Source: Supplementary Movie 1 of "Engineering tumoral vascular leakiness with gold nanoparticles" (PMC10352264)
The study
The authors use live intravital fluorescence microscopy in anaesthetised mice to examine tumour blood vessels, and test whether gold nanoparticles given into the bloodstream beforehand affect how a second, fluorescent nanoparticle distributes in and around those vessels.

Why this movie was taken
It is the control (label "Ctrl") for the gold-treated group, which is shown in a separate movie. Tumour cells were implanted in one ear flap of a mouse (the text cites the movie with the 4T1 breast tumour model in BALB/c mice). Control animals got vehicle without gold (the methods give 1% BSA in PBS for controls) by vein, then 2.5 h later DiO-labelled PEG-b-PLGA polymer nanoparticles, about 100 nm (green), a tracer for particles carried in the blood. Green shows the tracer only; cells and vessel walls are not labelled in this view. Single panel, laser scanning microscope. The printed clock runs from 01:10:00 to 02:00:00, read as h:min:s, about 1 min per frame over 51 frames; its zero is probably tracer injection, but this is not stated for the movie. Scale bar 20 µm.

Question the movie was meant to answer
In a control tumour, where is the green tracer relative to the vessels, and does its distribution or brightness change over time?

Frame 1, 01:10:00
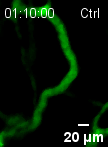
This tumour's blood supply is a network of endothelial tubes carrying plasma, blood cells and, here, the DiO-labelled nanoparticles. The PEG coat slows protein binding and capture by liver and spleen macrophages, so such particles usually circulate longer than uncoated PLGA (PMC9437283). At about 100 nm they are too large for ordinary endothelial junctions. How such particles leave tumour vessels is debated: wide gaps and patchy pericyte cover were long thought to be the main exits, but other work found gaps rare and most entry active, through the endothelial cells (cited in PMC9960641). The control asks how this balance of circulation, clearance and escape runs without gold, so that any change in the gold-treated mouse can be judged against it.

At 01:10, probably 70 minutes after injection, the tracer is still largely in the blood. It fills the lumen of a winding vessel roughly 13–15 µm wide, fairly evenly along its length and with clear margins, so the vessel is open to plasma, although flow itself cannot be read from one frame. The tissue on either side is dark, so little tracer has accumulated there at this display setting. Much fainter branches nearby are probably thinner, deeper or poorly perfused. The hazy patch beside the lower junction could be overlapping vessels below focus or tracer already leaked; whether it spreads or brightens should help separate these.

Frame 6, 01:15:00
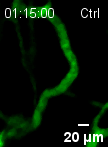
The tracer stays in the blood over these five minutes, with no sign of it building up in the tissue: the main vessel keeps its width and sharp margins, and the tissue beside it stays dark. What changes is the filling of the lumen. The even column becomes mottled, and by 01:14 and 01:15 darker bands cross it at positions that shift from minute to minute. Red and white cells take up no plasma space for the particles, so passing groups of them probably cast these gaps. Fast flow would blur them, so clearer bands may mean slower or more uneven flow, common in tumour vessels elsewhere, though frames a minute apart cannot measure speed.

The thin capillary inside the loop, broken at 01:10, now carries tracer as a continuous thread. Plasma may be filling it better, or a small focus shift may have brought it into view. The hazy patch by the lower junction changes internally without spreading, which favours overlapping vessels over an expanding leak.

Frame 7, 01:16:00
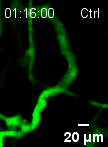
The network itself probably did not change in this minute; the optical section through it did, by refocusing or by the ear shifting. The upper limb of the main vessel and the vessels near the scale bar dim, while the lower limb doubles in brightness and a straight capillary inside the loop and a side branch at the bend sharpen with it. Blood flow would be unlikely to redistribute tracer this way in such separate vessels, so the brighter lumens do not mean more particles have arrived.

The straight capillary was only a faint blur beside the thin strand that filled by 01:15; that strand now fades, so the two are separate vessels at different depths. A faint thread now also links the straight capillary to the main vessel near the side branch. The new plane settles the hazy patch: it resolves into bounded, tracer-filled vessels joining the main one around a dark gap of tissue, so it was mostly out-of-focus vasculature rather than a leak. Some branches I called possibly poorly perfused do carry tracer. The tissue between vessels stays dark, so tracer remains largely intravascular. A small notch in the lower limb could be a wall-attached leukocyte, a bulging endothelial cell or simply vessel shape; its persistence would help tell.

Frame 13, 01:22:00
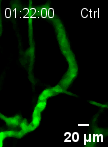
Blood keeps moving through the lower limb of the main vessel, and its mix of plasma and cells keeps changing. The tracer column is broken by dark gaps at 01:17, almost solid at 01:20, then banded again by 01:22, with the gaps in new places. A fixed clot or wall deposit would hold its position, so these are more likely red cells, alone or in small groups, displacing tracer-bearing plasma. The solid column at 01:20 would then be a plasma-rich stretch, although a small focus change or display saturation could also hide gaps.

The lower vessels end dimmer than at 01:16, but they brightened in between, so this is not yet evidence of clearance from the blood. The notch I noted persists in the vessel outline, which makes a passing leukocyte unlikely and favours wall shape, though an adherent cell remains possible. Vessel margins hold and the tissue beside them stays dark, so no leakage is detectable at this display setting.

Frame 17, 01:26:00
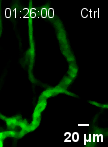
Blood keeps moving through the main vessel with a changing mix of plasma and cells, and this now shows in the upper limb too. Dark bands cross its bend at 01:26 where the tracer was more even at 01:22, probably red cells displacing plasma. In the lower limb, a bright swelling beside the notch recurs from 01:22 to 01:25, so part of the mottling I put down to passing cells probably reflects fixed lumen shape.

The straight capillary inside the loop and the faint thread that has linked it to the main vessel since 01:16 brighten again after a dip at 01:22. More plasma may be entering them, but a small focus shift is at least as likely, since the upper limb dims meanwhile. The side branch's gap stays put, unlike the moving bands, so that segment probably dips out of plane or is poorly filled.

Lower-limb brightness rises and falls, showing no steady clearance, and the surrounding tissue remains dark.

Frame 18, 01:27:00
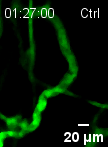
Plasma and blood cells keep exchanging places inside the main vessel. In the lower limb, the swelling beside the notch held a small dark void at 01:26 and is now solidly filled with tracer, with dimmer segments above and below it. Cells there have probably moved on and left a plasma-rich pocket. The swelling thus combines a fixed lumen shape with contents that turn over, which argues against tracer simply sticking at that spot. At the upper bend, the several bands of 01:26 have given way to a more even column with one oblique gap, as expected if red cells are passing through.

The capillary inside the loop, its thread to the main vessel and the near part of the side branch dim together while the upper limb brightens. This reverses the earlier trend and favours a small focus shift over real changes in capillary filling. The vessel margins hold and the tissue stays dark, so there is still no detectable leakage.

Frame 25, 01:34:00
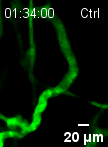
The main vessel's lower limb passes through a plasma-rich spell lasting a few minutes. Its tracer column is broken at 01:27 and 01:28, fills almost solidly from 01:29 to 01:32, then becomes mottled again by 01:33 and 01:34. In other tumours, red cell supply to individual vessels often fluctuates over minutes, so fewer cells were probably entering this segment. Faster flow blurring the cells, or display saturation hiding gaps, could look similar. The upper limb does not brighten in step and ends slightly dimmer, so this is not a field-wide rise in circulating tracer; a slight focus tilt is possible.

The swelling beside the notch stays among the brightest stretches throughout, supporting a fixed lumen shape. At the lower junction, the vessel above the dark tissue gap fills more continuously, yet the gap persists. Tracer is therefore refilling the lumen there, with no sign of it spreading into tissue. Neither clearance nor leakage is detectable.

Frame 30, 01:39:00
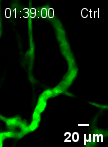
Blood cells and plasma keep passing through the lower limb, with no lasting shift in its filling. The tracer column is mottled at 01:35 and 01:36, fuller at 01:37, then banded again at 01:38 and 01:39. At 01:36 the upper limb brightens while the inner capillary and the junction vessels dim, although the lower limb as a whole barely changes. Neighbouring vessels moving in opposite directions fit a small focus shift better than a change in the blood. The upper limb stays brighter afterwards while the junction vessels recover, so focus does not explain every change.

The brightest stretches at 01:39 are again the swelling beside the notch and the elbow above the junction, so lumen shape and depth probably set this pattern while passing cells modify it. The swelling still varies, from mottled at 01:36 to nearly solid tracer a minute later, which argues against particles simply stuck to its wall.

Vessel margins hold and the gap at the junction stays open. After 29 minutes, the tracer still shows no detectable build-up in tissue and no steady loss from the blood.

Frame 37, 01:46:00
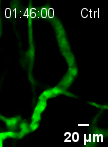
The vessels at the lower junction change more than the main vessel. Until 01:41 a tracer-filled arm arches over the dark gap and joins the hazy vessel to the main one. By 01:42 this ring is losing its outline, and from 01:44 the arm survives only as a rounded stub, with a dark break between it and the hazy vessel. The break persists to 01:46, longer than the usual band flicker. Blood cells may have packed or lodged in this short connection and excluded plasma, as intermittent plugging does in other tumours. A local focus shift or movement of the vessel could equally hide it, because the thread from the inner capillary also fades. I described the gap as stable tissue; with its boundary changing, some of that darkness may be cell-filled or out-of-focus lumen.

The lower limb is dimmer and more mottled at 01:46, after being bright at 01:45, so this is not clearance. No tracer spreads around the altered junction, giving no sign of leakage.

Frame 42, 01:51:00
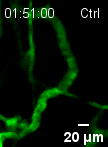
The lower limb of the main vessel passes through another plasma-rich spell, then dims sharply. At 01:47 narrow dark bands, probably red cells, split its tracer into bright plugs. By 01:48 the plugs merge into a nearly solid column that ends abruptly at the elbow, with dimmer lumen beyond. The upper limb shows no matching surge, so this spell is local to the lower limb, probably fewer cells in it, although display saturation could hide some gaps.

Mottling returns at 01:50, and by 01:51 the limb is dimmer than at 01:46. This last drop is not local: the upper limb, the channel beyond the elbow, the inner capillary and the side branch all fade in the same minute, and only the hazy vessel brightens. A change so sudden in so many vessels is more likely a focus shift than clearance from the blood, with more blood cells in the lower limb a possible addition.

At the junction, the stub dims and the break toward the hazy vessel remains, nine minutes after it appeared, with only faint tracer across it. Brief plugging by a passing group of cells now fits less well than longer plugging or a lasting shift of that small vessel out of plane. The surrounding tissue stays dark, so leakage remains undetectable.

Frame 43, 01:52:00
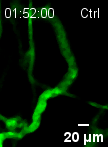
The main vessel's lower limb refills with tracer-bearing plasma within a minute, so its dimness at 01:51 was not clearance from the blood. The mottled column becomes brighter and almost continuous from the side branch to the elbow, while its width holds. The bend recovers in part, but the rest of the upper limb, which had dimmed with it, stays dim. Fewer red cells in the lower limb could explain this uneven recovery. However, the thread from the inner capillary brightens too, while the side branch and the vessels near the scale bar fade slightly, so a small focus tilt probably contributes.

At the junction, the stub loses its bright centre, and faint tracer now runs around a small dark void beside the hazy vessel. Plasma may be skirting blood cells in the connection, or a tiny vascular loop may have come into focus. Either way, the connection carries a little tracer but is still much dimmer than before 01:42, so it is narrowed, partly plugged or partly out of plane. The surrounding tissue remains dark, with no detectable leakage.

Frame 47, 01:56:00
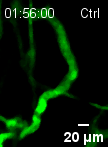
Blood in the lower limb separates again into plasma-rich and cell-rich stretches. The nearly continuous tracer column breaks into brighter plugs by 01:54. At 01:55 the swelling beside the notch holds a small dark void, probably a blood cell or small group, and a minute later it is a solid, sharply ended plasma plug with a dim band just below it. This repeats the void-then-filling sequence of 01:26 to 01:27, so the swelling may briefly hold cells before they move on.

Beyond the elbow, the main channel to the lower vessel is interrupted at 01:54, dimly filled at 01:55 and dark again at 01:56. Intermittent cell packing could exclude plasma there, but this does not show that flow stops. The upper limb brightens while the inner capillary dims, so a small focus shift probably contributes. The plug's brightness is local, not more tracer in the circulation, and the tissue beside it stays dark, with no detectable leakage.

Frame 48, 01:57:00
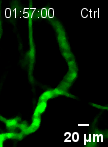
The main channel beyond the elbow carries tracer again: the dark break of 01:56 is bridged into the lower vessel, and the connection toward the hazy vessel also refills, closing a ring around the small dark gap. Both passages are therefore still open, and neither is permanently plugged. Cells may have moved on, but the lower limb, inner capillary and side branch brighten together while the upper limb dims, the same grouping as at 01:16. A focus shift therefore probably explains much of this, and I leaned too far toward cell packing for the break beyond the elbow.

At the side branch, a tracer-rich streak runs from its mouth into the lower limb, beside the dimmer upper limb. Plasma-rich blood could be joining there, since thin branches often carry fewer red cells, but flow direction is unknown and focal depth could give the same contrast. Bands return in the upper limb, fitting passing cells. The tissue, including the enclosed gap, stays dark, with no detectable leakage.

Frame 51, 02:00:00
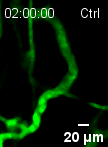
Blood keeps sorting into plasma-rich and cell-rich stretches in the lower limb. At 01:58 the elbow holds a sharp dark void about 5–7 µm across near its outer wall, close to the size of one mouse red cell, and it is gone a minute later, as expected of a passing cell. A smaller void sat at the same elbow at 01:31, so cells may slow there. By 02:00 the swelling beside the notch, solid with tracer until 01:59, is mottled, and the brightest plug lies between notch and elbow. The swelling has been the brightest stretch on average since 01:16, so lumen shape and depth set a standing pattern and changing contents override it for a minute or two.

The streak from the side branch lasts through 01:59, then weakens as the upper limb fills more evenly. Plasma-rich inflow may have eased, but a focus shift could do the same. The channel beyond the elbow breaks at 01:59 and is bridged at 02:00, again arguing against lasting closure. The short connection to the hazy vessel keeps the tracer it regained at 01:57, though dimmer than before 01:42.

Over 50 minutes, the control tracer stays mainly intravascular, without detectable tissue build-up. Loss from blood can only be judged since 01:16, within one optical section, and neither limb of the main vessel fades steadily over those 44 minutes. Slight leakage or slow clearance could remain hidden by display threshold and focus changes.

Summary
Tumour vessels carry plasma, blood cells and the DiO-labelled nanoparticles. The tracer stays in plasma, so it outlines open lumens, and blood cells probably appear as gaps in it. At 01:10 it fairly evenly fills a winding vessel about 13–15 µm wide. Mottling is clear by 01:14–01:15. At 01:16 a shift in the optical section brings the lower limb, a straight inner capillary and the side branch into view, and the hazy patch resolves into vessels. From then on the lower limb alternates between banded stretches (01:22, 01:46, 02:00) and nearly solid ones (01:20, 01:29–01:32, 01:48), probably as the mix of cells and plasma changes, with focus contributing. One short connection at the lower junction loses most of its tracer at 01:42, stays faint until about 01:56 and partly refills from 01:57, still dimmer than before. The main vessel keeps its course and approximate width throughout, and the tissue beside it stays dark.

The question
In this control tumour the tracer is mainly inside the vessels. I saw no halo, spreading patch, wall-bound cluster or gradual brightening of the tissue; compare 01:10, 01:22, 01:39, 01:52 and 02:00. In the companion gold movie, over the same clock, bright clusters build up in and along the vessel and a haze spreads through the tissue within about 15 minutes, so tracer outside vessels can be seen in this kind of recording. Brightness in the control vessels changes from minute to minute without steady loss: from 01:16 to 02:00 neither limb of the main vessel shows a trend. The hazy vessel ends somewhat dimmer and the side branch brighter, opposite changes that fit slow focus drift. The 01:10–01:16 difference is mostly focus and should not be read as tracer arriving or leaving, and the brief dimming at 01:51 affects most vessels together. The movie answers location clearly at this display setting, but change over time only partly. Control tissue sits at the display's black level while the gold movie's background does not, so faint leakage could be cut off and the two should not be compared number for number. Slow clearance could be hidden by focus changes, the first 70 minutes are missing, and one field cannot represent all control tumours.

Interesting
First, the bands and the 5–7 µm void at 01:58 suggest an uneven supply of red cells, which could make oxygen delivery fluctuate; in window-chamber tumours red cell flux and oxygen vary together two to three times an hour (PMC7793090). Some bright and dim places recur at fixed positions, so lumen shape and depth explain part of the pattern. I am fairly confident that cells cause many of the shifting bands, less so about the slower swings. Labelled red cells with fast line scans would measure cell flux and velocity.

Second, from 01:16 the lower limb is always brighter than the upper limb of the same vessel, whereas before that shift they were nearly equal. Depth is therefore the likely reason, and the upper limb and inner capillary tend to change in opposite directions as focus wanders. The tracer-rich streak from the side branch's mouth at 01:57–01:59 could be plasma-rich inflow, with low confidence. Z-stacks and flow direction measurements would separate these.

Third, the lower junction connection is nearly empty of tracer for about 15 minutes, while the notch in the lower limb persists. Plugging by blood cells or a move out of plane could explain the first, and a wall-attached cell or bulging endothelium the second; confidence is low for both. In other 4T1 tumours PLGA particles gathered in clusters along vessel walls within 20–30 minutes and were taken up by neutrophils (PMC10674452), but nothing here stays bright and fixed in that way. Rapid z-stacks with labelled endothelium, leukocytes and platelets would test this.

